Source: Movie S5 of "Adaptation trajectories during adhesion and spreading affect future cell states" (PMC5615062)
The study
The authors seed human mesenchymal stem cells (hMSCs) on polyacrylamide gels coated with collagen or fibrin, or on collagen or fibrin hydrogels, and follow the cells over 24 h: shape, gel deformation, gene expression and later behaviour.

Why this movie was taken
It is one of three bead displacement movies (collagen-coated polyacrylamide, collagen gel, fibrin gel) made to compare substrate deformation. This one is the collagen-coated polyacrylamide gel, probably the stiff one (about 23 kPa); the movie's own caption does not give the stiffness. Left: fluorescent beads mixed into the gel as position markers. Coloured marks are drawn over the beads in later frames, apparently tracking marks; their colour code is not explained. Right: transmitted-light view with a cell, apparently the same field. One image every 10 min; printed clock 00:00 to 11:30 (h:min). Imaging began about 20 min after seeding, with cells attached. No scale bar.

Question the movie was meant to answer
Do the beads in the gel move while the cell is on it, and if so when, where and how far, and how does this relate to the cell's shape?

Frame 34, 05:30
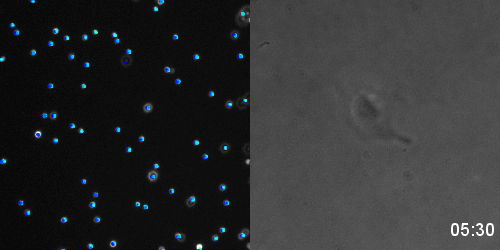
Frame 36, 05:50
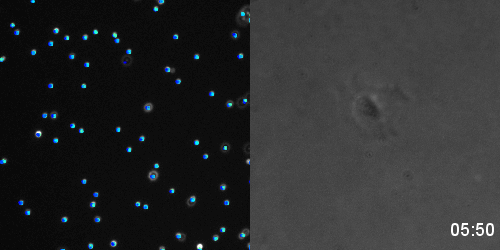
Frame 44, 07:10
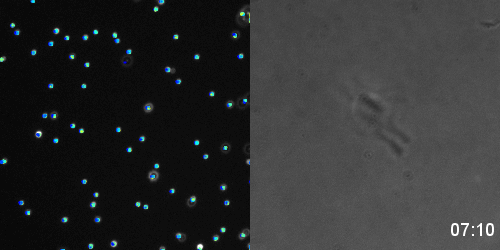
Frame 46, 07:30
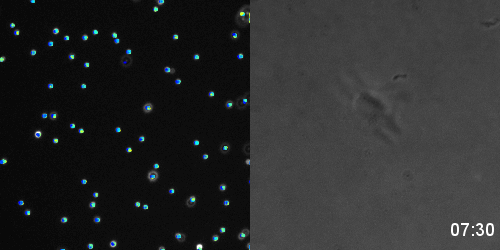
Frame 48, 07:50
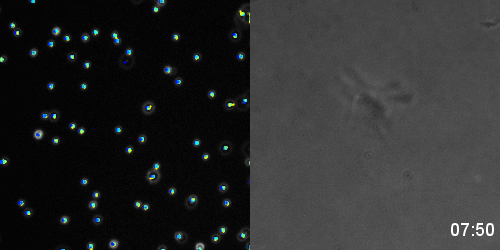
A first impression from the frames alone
Protrusive activity seems to travel round the cell margin in one direction, in about two slow circuits and part of a third. The notes read the axis changes as shifts and reversals, but the order of favoured sectors repeats. At 05:30 the main-arm end dominates, then the branch flank (05:50), the tail end (06:10-06:30), the opposite flank (scallops about 06:30) and the main-arm end again (06:50-07:10). Next come the branch flank (07:50), the tail end (08:10-08:40), the opposite flank (knob at 09:00) and the main-arm end (09:10). A branch on the branch flank (09:30) and a growing tail (10:10-11:10) follow, without a clear opposite-flank step. The sense of rotation is the same each time, with roughly 1.5 to 2 h per circuit. Lateral protrusion waves are known in spreading cells, generally over minutes, so a slow circuit would need another delay, such as adhesion turnover, membrane tension or microtubule reorganisation. With one cell, overlapping protrusions and only four sectors, a chance sequence or simple end-to-end alternation is possible.

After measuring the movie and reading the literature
Protrusion site slowly circles one stem cell
In one human stem cell on a collagen-coated gel, the favoured place for pushing out arms moved round the cell edge in one direction for about three turns at roughly two and a half hours each, but none of four other cells measured did the same, and a chance sequence is not ruled out.

One of five cells measured shows this, and the fairest comparison cell does not; no second cell on the same gel over the same hours was available, and nothing here tests a cause.

A human mesenchymal stem cell on a collagen-coated polyacrylamide gel first spreads as a disc, then sends out a few thick arms. The first reader saw the favoured side step round the margin one way. I find that order in the pixels. On enlarged frames the sequence is south-east arm (34), north-east lobe (36-38), north-west arm and south-west lamella (38-41), south-east pair (42-46), north-east (46-49), north-west (49-54), south-west knob (55-56), then south-east with an overlapping north-east branch. Thirteen activity peaks from frame 20 to 64 give twelve steps: eleven anticlockwise, one tie, none reversed. The main angle of activity advances 2.4 turns in the reader's window and 3.3 over frames 16-70, about 148 min per turn. Dark arms alone and newly dark pixels agree.

Is it more than chance? Shifting quadrants in time gives two-sided p of 0.013-0.020. Keeping the strong north-west/south-east alternation and moving the flanks separately gives 0.0099-0.023; moving them together gives 0.036-0.055. Other results weaken it: the earliest circuit alone is not significant, direction in the reader's window has p=0.09, unsmoothed data have 6 backward steps of 54, heavier smoothing leaves 2.1 turns, and same-angle autocorrelation at 140-150 min is only 0.08. So direction is better supported than a fixed period, and the pattern was noticed before it was tested.

It does not repeat. The cell on fibrin-coated polyacrylamide shows no net rotation in six hours; S6 and S7 show no steady march; S1, too short, leans the other way (p=0.05). No handedness is claimed for hMSCs.

The source paper says only that small protrusions eventually appear; Figs 1 and 3 show area, perimeter and bead displacement. The nearest opened paper, PMC3914813, cites lateral waves and a travelling lamellipodium, with cycles of minutes. PMC5436877 describes lamellipodia at two ends taking turns. What remains new is the slow time scale with large arms, in one cell.

I give a real moving protrusion preference about 50%, chance order about 35%, alternation with incidental flank events about 12%. Decisive test: the same kymograph, with its direction test fixed beforehand, in tens of hMSCs on stiff collagen-coated gel for 12 h, then with matrix adhesion or microtubules perturbed.

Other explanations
(1) Chance order of protrusions in a cell that tends to protrude next to or opposite its last site (about 35%). For: chosen by eye, 13 events, 0 of 4 repeats, weak periodicity, several tests at p 0.05-0.09. Against: most shuffles p 0.01-0.04; no reversed step. Null choice matters: none fully models neighbour-to-neighbour persistence with random sign, except block sign-flips (p=0.002 to 0.031).
(2) NW-SE end-to-end alternation with incidental flank events (about 12%). For: NW and SE are the strongest sectors; such alternation is published; shared flank shift p=0.036-0.055. Against: NE falls between SE and NW each round; separate flank shifts p=0.0099; synthetic standing oscillation reaches 3.3 turns in 1%.
(3) Drift, focus, flow or debris (under 3%). Arms plain by eye, fixed and tracked centres agree; bead drift not measured.
(4) Rigid or chiral rotation of the cell body carrying the arms (under 3%). Body stays elongated NW-SE by eye from frame 36; not measured.

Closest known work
Nearest, PMC3914813 (opened): a lamellipodium model whose introduction cites lateral waves round the circumference of spreading cells (Döbereiner 2006) and a lamellipodium travelling round a circular Drosophila cell after PAK3 depletion; neither original opened. Same: protrusion travels round the perimeter. Differs: the cycles it quotes are 1-2 to about 18 min, of thin lamellipodia; here large arms, about 2.5 h per turn, in an unperturbed hMSC.
PMC5436877 (opened): melanoma cells with persistent, random or oscillatory lamellipodia, the last at opposite ends out of phase; matrix-GTPase model. Same: protrusions compete and take turns. Differs: two ends, no circuit in the passages read.
PMC7929972 (opened): GTPase-actin models with spiral waves deforming cells; theory only.
PMC12387757 (opened): Caco-2 nucleus and cytoplasm rotate one way; cites HFF nuclear rotation. Differs: internal rotation.
PMC7380942, PMC10014943, PMC5736583: seen in search, not opened.
Left as new: only the slow time scale and the large arms, in one cell.

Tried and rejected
First kymograph had a wrong centre, dropped; the second masked nearly all far pixels as debris, replaced in a check. Rotation before frame 16 rejected (frames 10-33: 0.14 turn, or -0.80 in an outer ring). Shared handedness of hMSCs rejected: all four other cells lean weakly the other way or neither. A strict period not supported (autocorrelation 0.08). Claim of 'no reversals' withdrawn for raw data (6 of 54 steps backward). Pure NW-SE alternation disfavoured, not excluded.

